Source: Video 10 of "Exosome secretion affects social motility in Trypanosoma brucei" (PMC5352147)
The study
The authors work on procyclic (insect-stage) Trypanosoma brucei, a single-celled parasite. They study vesicles released by stressed parasites, and use time-lapse microscopy to test whether these vesicles, or cells that release them, affect the group movement of parasites on semi-solid agar ("social motility").

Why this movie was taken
It is the untreated reference, wild-type cells (strain Lister 427) plated alone, for comparison with movies in which wild-type cells are mixed with gene-silenced cells. It is a single panel of grey transmitted-light images with no fluorescent marker. The methods give 5 µl of culture containing 2×10^8 cells spotted on the plate, imaging at room temperature, starting about 30 min after plating; whether that start applies to this movie is not stated. The printed clock runs from 00:00 to 28:49 hrs over 134 frames, about 13 min apart if evenly spaced. Scale bar 500 µm. No structures are labelled; the small round features on the surface are not identified.

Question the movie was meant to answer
How do groups of wild-type parasites move and change shape on the agar surface over about a day?

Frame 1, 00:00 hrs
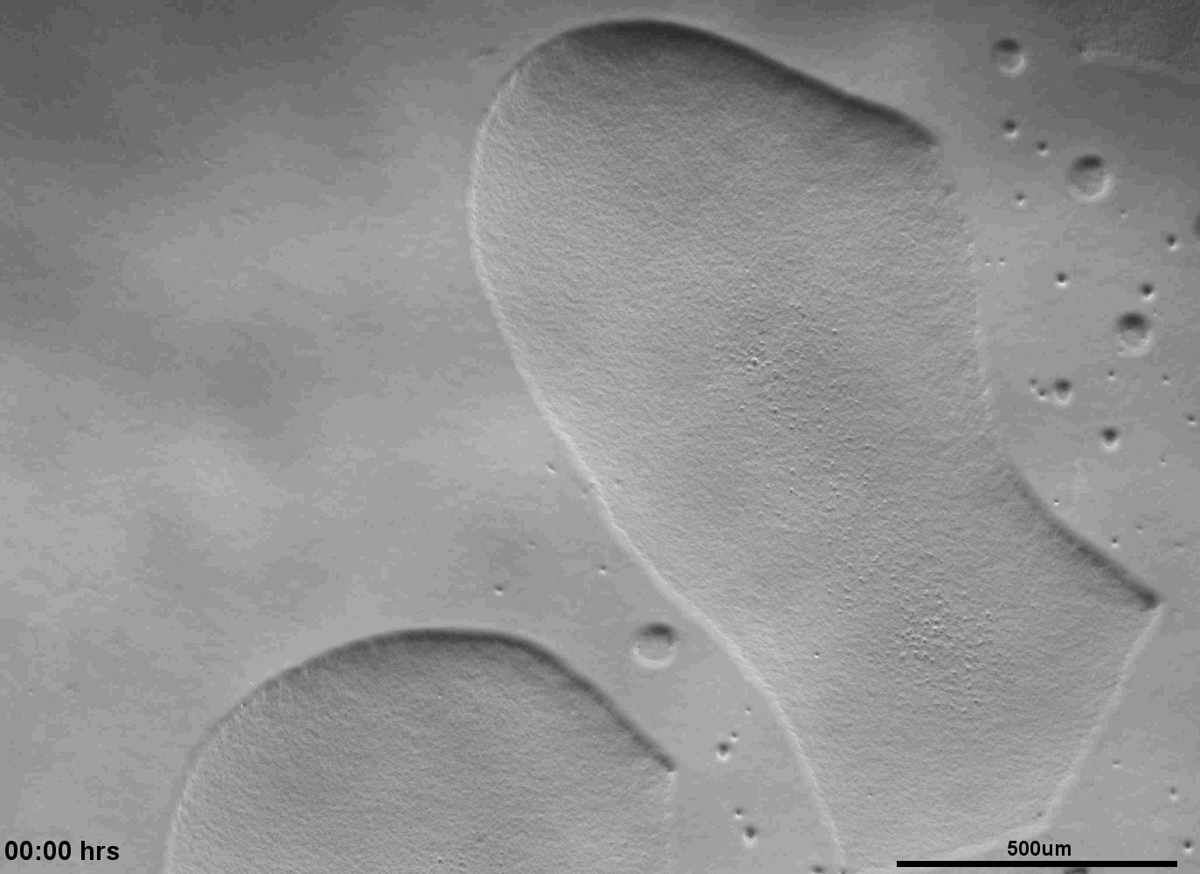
Procyclic trypanosomes, the form that lives in the tsetse midgut, fill at least three separate communities here, each a dense population in a shallow pool of liquid on the agar. Each cell is roughly 20 µm long and swims by beating a single flagellum attached along its body. Work elsewhere shows that such cells on semi-solid agar gather into groups, swim packed within a shared fluid film whose border stops them (PMC7987620), and advance together as lobes or projections. Surface tension probably confines the cells, so the boundary moves only when they and their fluid push or wet fresh agar. In other studies, cAMP signalling and self-generated pH gradients help steer this (PMC8807625), and groups often avoid one another (PMC2813273).

This movie sets the untreated baseline: how wild-type groups travel and reshape without stressed, vesicle-releasing neighbours.

The groups are already cohesive. The largest, over 1.5 mm long and partly out of view, has a smooth rounded end and fine grain throughout, consistent with packed cells too small to resolve clearly. Bare agar separates it from a smaller group, and from the margin of a third, equally grainy, that just enters the field beyond the largest group's rear flank. Sharp corners suggest boundaries pinned on the agar, while the faint stretch of edge between the largest group's corners may be thinner fluid, or simply poorly shaded by oblique light. Coarser interior grains could be cell clumps. Direction of movement cannot yet be judged.

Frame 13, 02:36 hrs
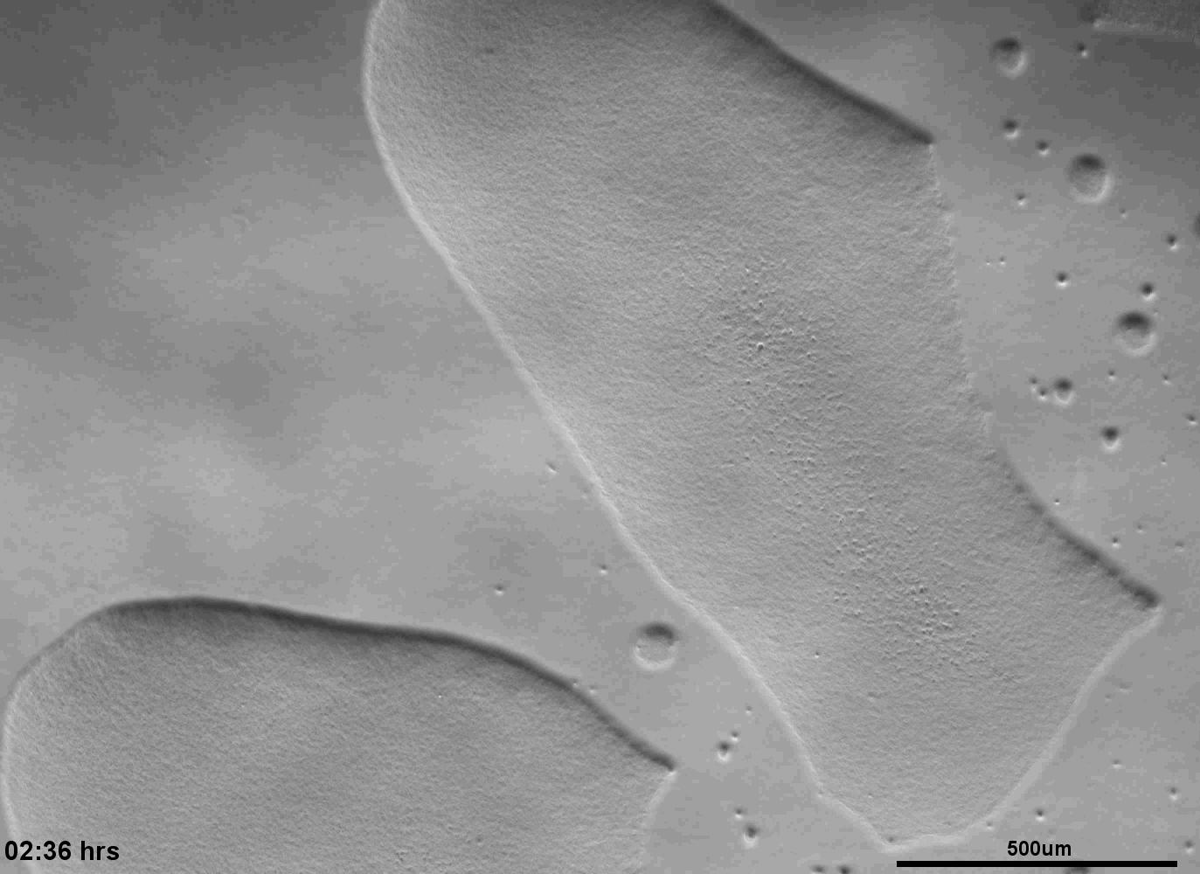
The two main communities are now migrating as whole groups. The smaller one's rounded front advances about 300 µm in 2.6 hours, at a pace that roughly doubles over the interval; the larger one's leading end also bulges outward and passes out of view. Behind them, the trailing margins draw inward by tens of micrometres. The most prominent corners stay fixed, but one shallower corner near the larger group's lower end lets go between 01:44 and 02:10 and leaves a small bead. The third group's margin withdraws about 50 µm in short slips, leaving a bead of its own. This supports the idea that corners are pinned contact points and shows that the groups are translocating, not just spreading. Cell division is too slow to explain this.

Individual trypanosomes swim at micrometres per second in other studies, whereas these fronts cover only about 1–2.5 µm per minute, close to the 2.3 µm per minute reported for another projection (PMC2813273). The limit is probably how fast the cells and their fluid can wet new agar. The flanks of the larger and smaller groups facing each other barely move, which could reflect mutual avoidance or simply pinning. Roughly parallel headings suggest a shared cue, but fluid drifting on tilted agar cannot be excluded.

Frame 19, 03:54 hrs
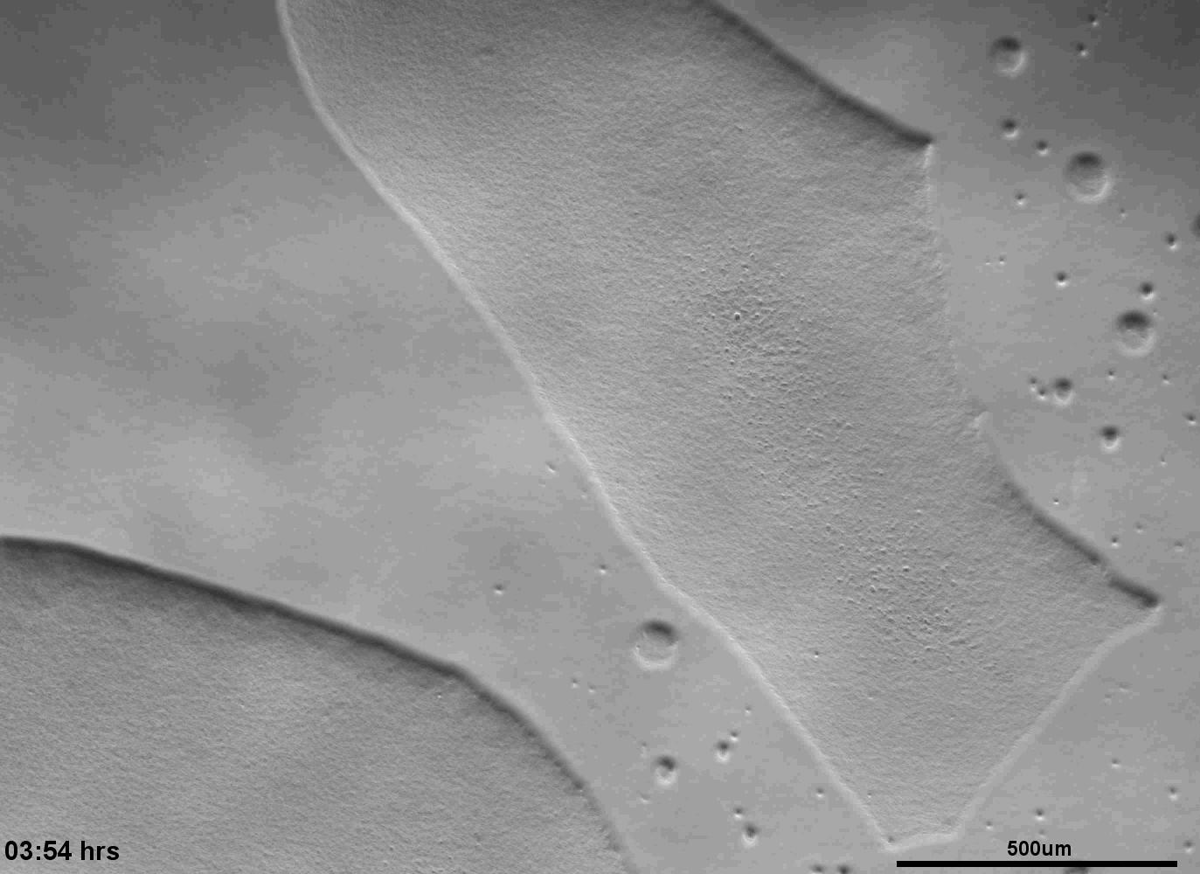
The smaller community has let go of its rear anchor, and this is the clearest sign yet that surface tension shapes these groups. Its pinned corner holds while the adjoining flank becomes concave, then releases between 03:28 and 03:41. The parasites and their fluid withdraw roughly 110–150 µm in at most 13 minutes and more slowly afterwards, leaving a rounded rear and a small bead of fluid or debris at the old anchor. Stretched liquid relaxing after depinning explains this speed better than swimming alone, though the cells' forward movement probably supplied the pull.

The smaller group's tip has migrated out of view. The larger group's leading side advances up to about 150 µm, near 2 µm per minute, while its rear margins retreat by tens of micrometres and straighten, and its main corners stay pinned. The third group's margin slips off its corner before 03:02, leaving another bead, and withdraws out of the field by 03:28. The gap between the two remaining groups widens near the released corner, so pinning, rather than avoidance, probably explains the earlier stillness there. A fluid drift could still contribute to the shared heading.

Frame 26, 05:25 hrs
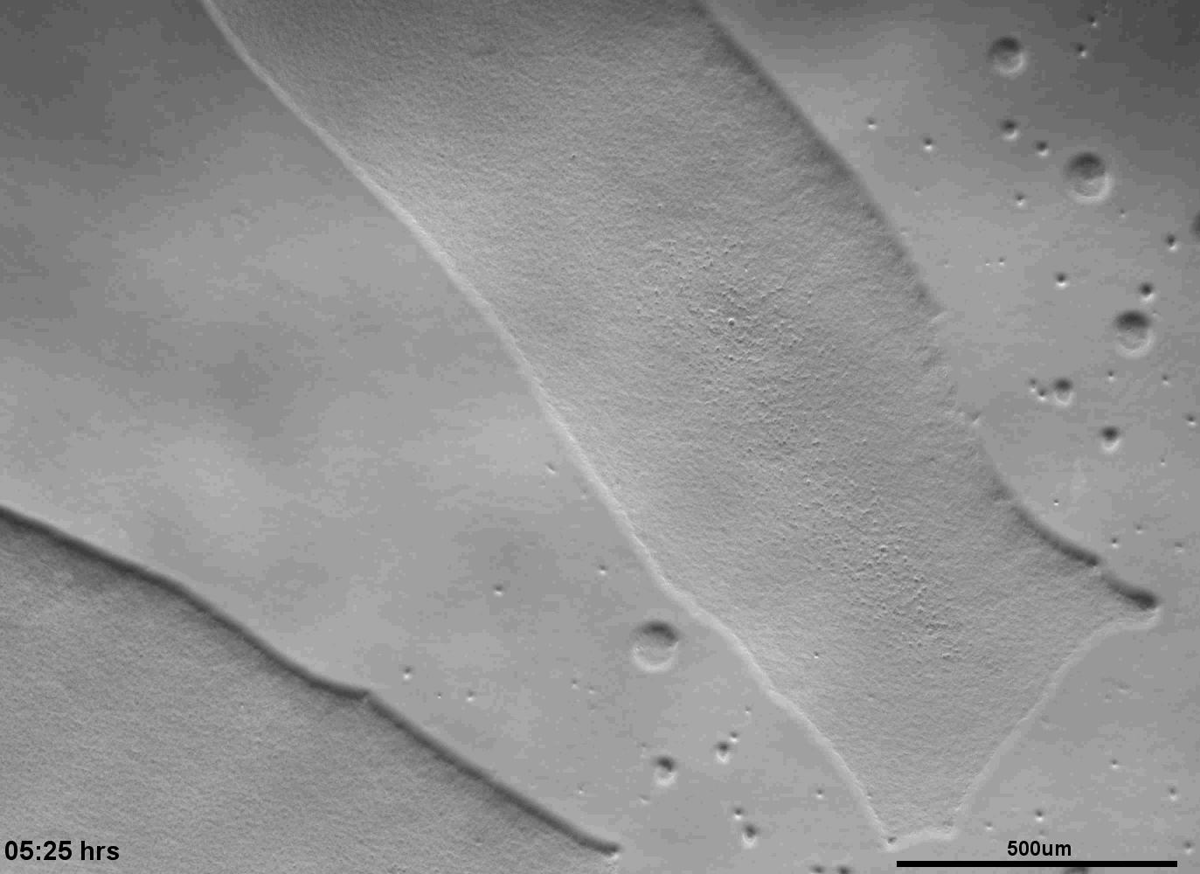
Both communities keep migrating by stick-slip: their leading sides creep while their rear margins jump from one anchor to the next. The larger group's upper rear corner lets go within 13 minutes of 03:54, catches briefly on a second point, then slips again, withdrawing about 130 µm to leave a smooth flank. The smaller group's rear flank repeatedly snags and frees itself, its kinks coinciding with tiny features left on bare agar. At least one was already visible inside the group, so the bead at the earlier anchor may be a pre-existing pinning point rather than something the cells left.

The larger group's leading flank advances only about 1 µm per minute. Its tail stays pinned as both sides turn concave, probably because cells and fluid are being drawn forward. The smaller group's flank farther forward moves roughly 60 µm outward into the gap while its rear recedes, so the communities show no clear repulsion at this distance.

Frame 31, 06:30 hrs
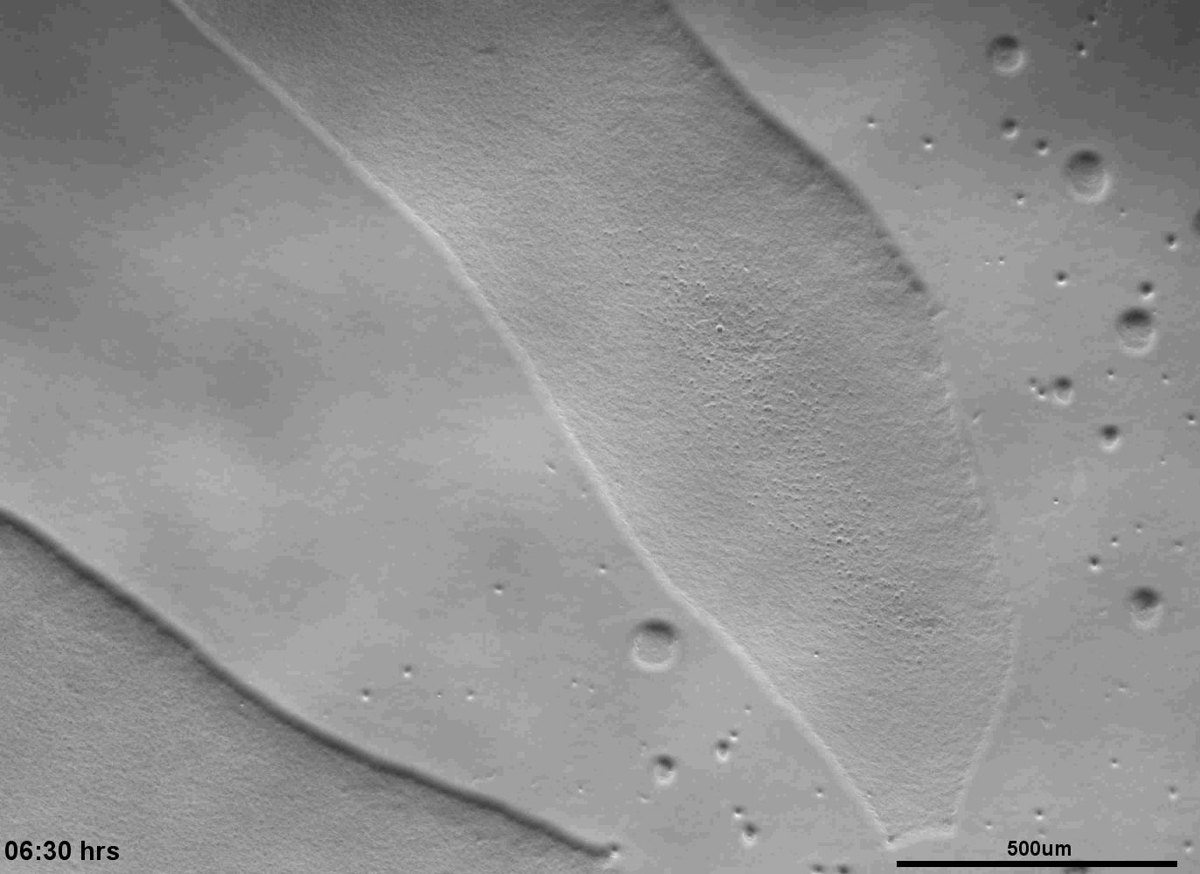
The larger community now frees its stretched tail, so its parasites collect into a more compact, rounded body. The tail, drawn out with both sides concave, necks behind a swollen end until 05:38. Between 05:38 and 05:51 the neck breaks: the body slips to a nearer anchor and leaves a round drop about 60 µm across. It is off that anchor too by 06:04, withdrawing about 230 µm in two jumps before slowing sharply. Surface tension probably powers both the pinch-off and the jumps, while the cells' slower forward migration loads them. The drop is probably the group's own fluid, perhaps with stranded parasites; in other work, projection tips also round up and pinch off drops (PMC7987620). The second anchor leaves only a small bead.

The smaller community repeats the cycle: its kinked flank releases between 05:51 and 06:04 and recedes up to about 100 µm, exposing a small feature at the kink. Some anchors may therefore be fixed points, but the tail's drop is not a pre-existing one.

Advance is modest and localized. The larger group's leading flank moves roughly 40 µm near the field edge but is almost still elsewhere, and its lower end remains pinned. The smaller group's flank, which earlier bulged into the gap, now recedes too. The gap widens mainly through that retreat, which fits loss of anchors at least as well as mutual avoidance.

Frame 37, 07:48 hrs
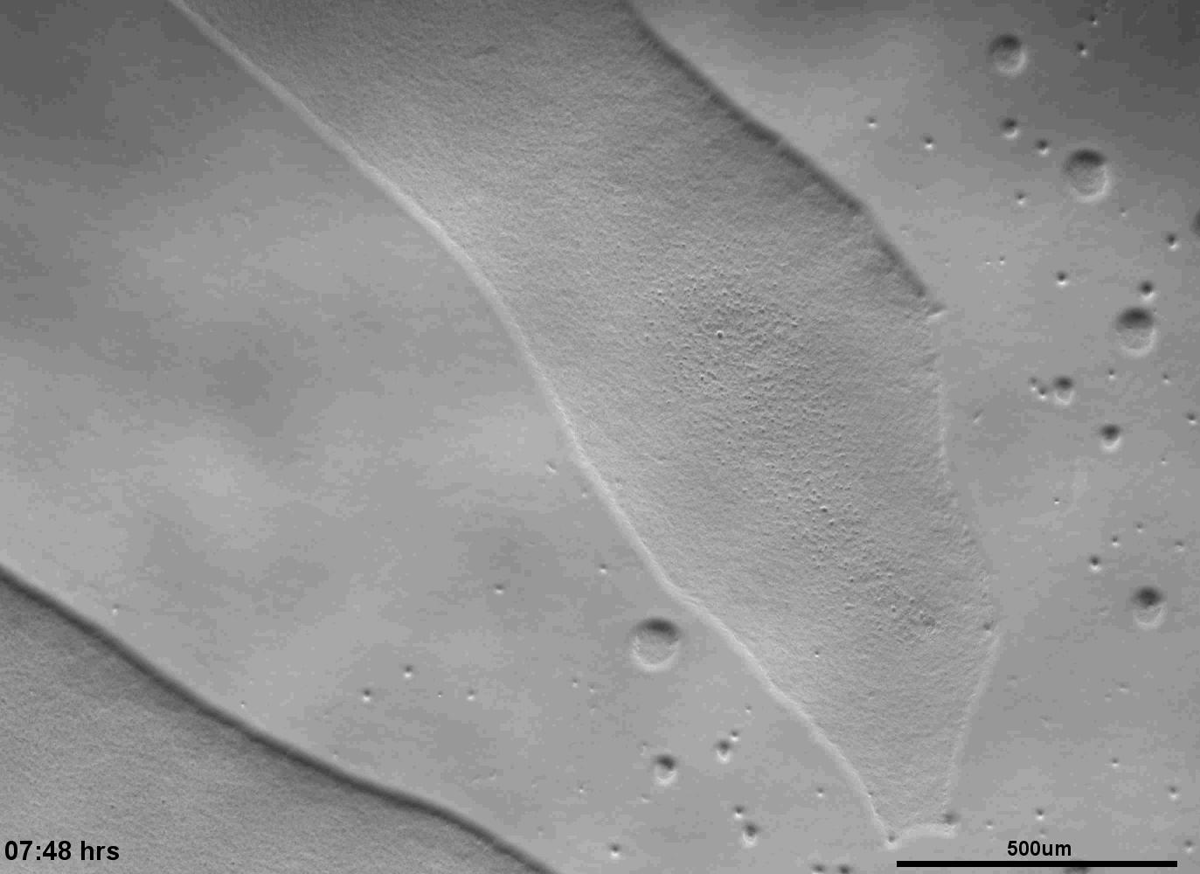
Both communities are withdrawing across their anchors, with no clear advance in view. The smaller group frees its corner between 06:30 and 06:43, recoiling roughly 50 µm in at most 13 minutes before slowing to a creep. Farther along, its flank retreats about 80 µm overall, near 1 µm per minute, snagging briefly around 06:56–07:09. A surface feature already visible inside the group at 06:30 is now exposed, further support for pre-existing pinning points.

The larger group's flank facing the gap is almost still, while its rear flank recedes up to about 45 µm and hangs between two sharpening corners; its tail stays pinned. The body therefore narrows. Cells and fluid are probably being drawn toward the part out of view, although fluid loss to air or agar could also shrink it. Only the smaller group's withdrawal widens the gap appreciably, so mutual repulsion remains unproven.

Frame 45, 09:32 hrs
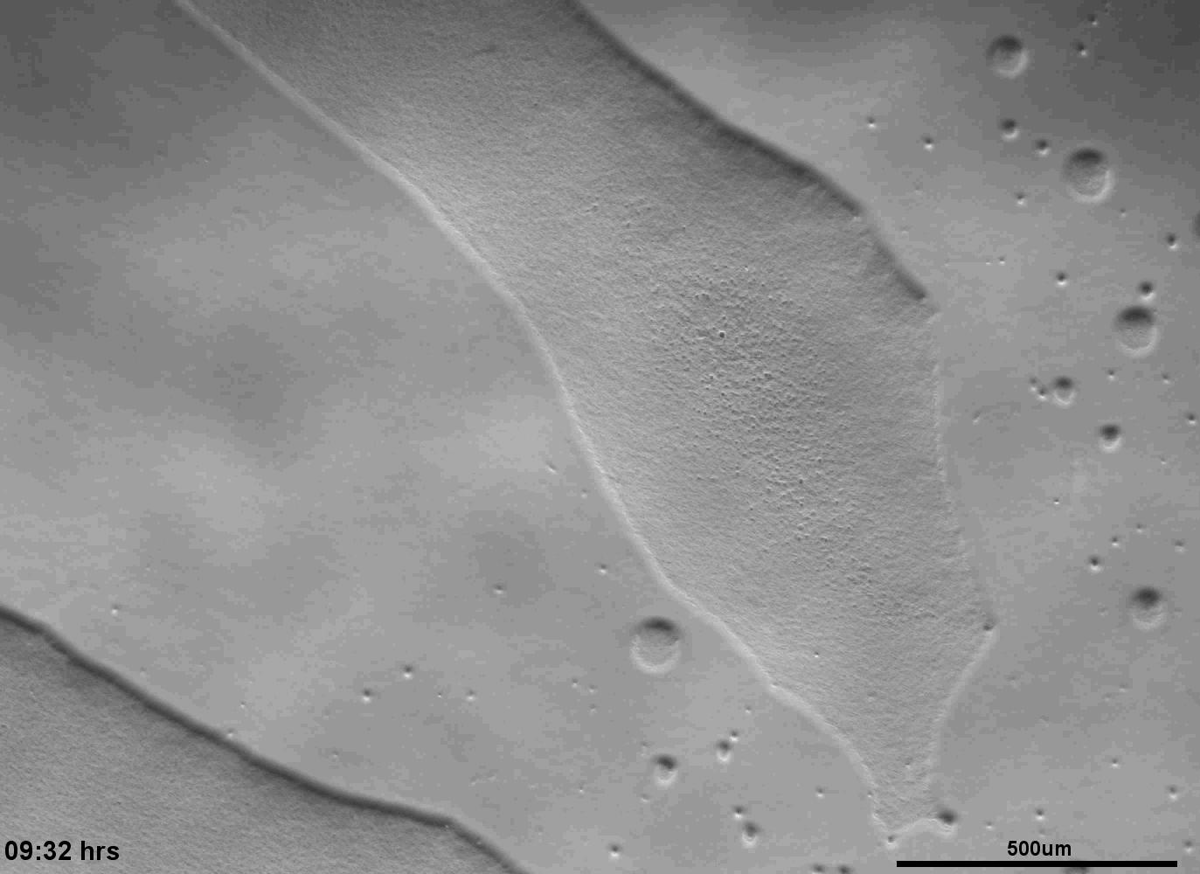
Both communities keep losing ground at their edges, and the larger one is now being pinched near its pinned tail. Its two tail anchors hold while the flanks curve inward gradually, with no jump, narrowing the neck from roughly 200 to 120 µm. Cells and fluid are probably draining from the tail into the main body, so surface tension draws the neck in. Farther forward, its rear flank recedes up to about 70 µm but stays caught at corners. Its gap-facing flank, nearly still before, now retreats by roughly 20–30 µm.

The smaller group withdraws up to about 60 µm, averaging near 0.6 µm per minute. Its margin snags on a small surface feature from about 08:40, then straightens between 09:19 and 09:32, leaving that feature exposed.

The gap therefore widens from both sides. That would fit mutual avoidance, but the larger group shrinks on its far side too, so drainage out of view or fluid loss explains more. The coarse grains near its lower end have become less distinct, perhaps because clumps dispersed or moved.

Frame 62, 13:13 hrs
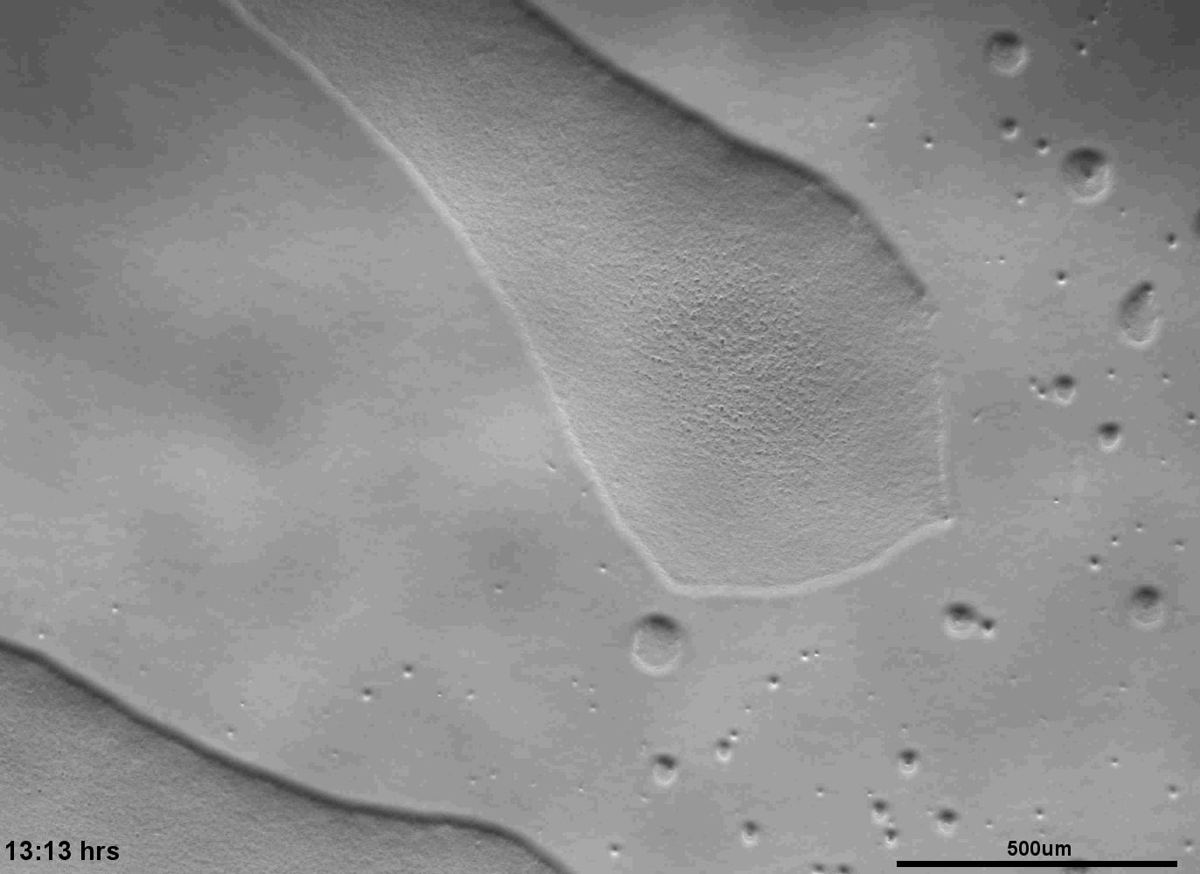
The larger community has freed its long-held tail, gathering its parasites into a blunter body. Between 09:45 and 09:58 the tail slips to a nearer anchor, and it is off that one by 10:24; the rear then rounds and creeps. The neighbouring corner slips about 30 µm by 11:29, leaving a small bead. From about 12:08 it is drawn into a short spout whose end swells into a drop. The spout snaps between 12:47 and 13:00, the margin jumps about 125 µm, and by 13:13 it has receded nearly 180 µm from the first anchor and caught on another. The drop it leaves is visibly the group's own fluid, pinched off, perhaps with stranded cells. Two other surface features beyond the group merge, suggesting that some are liquid drops.

Farther forward, both flanks draw in, by about 30–45 µm, again fitting drainage out of view or fluid loss. Coarse grain stays centred in the shrinking body, perhaps where cells cluster or the fluid is thickest.

The smaller group recedes up to about 60 µm at one end of its visible flank but, after 11:55, bulges outward about 50 µm at the other. Renewed local wetting, probably driven by cells and fluid redistributing, argues against uniform drying.

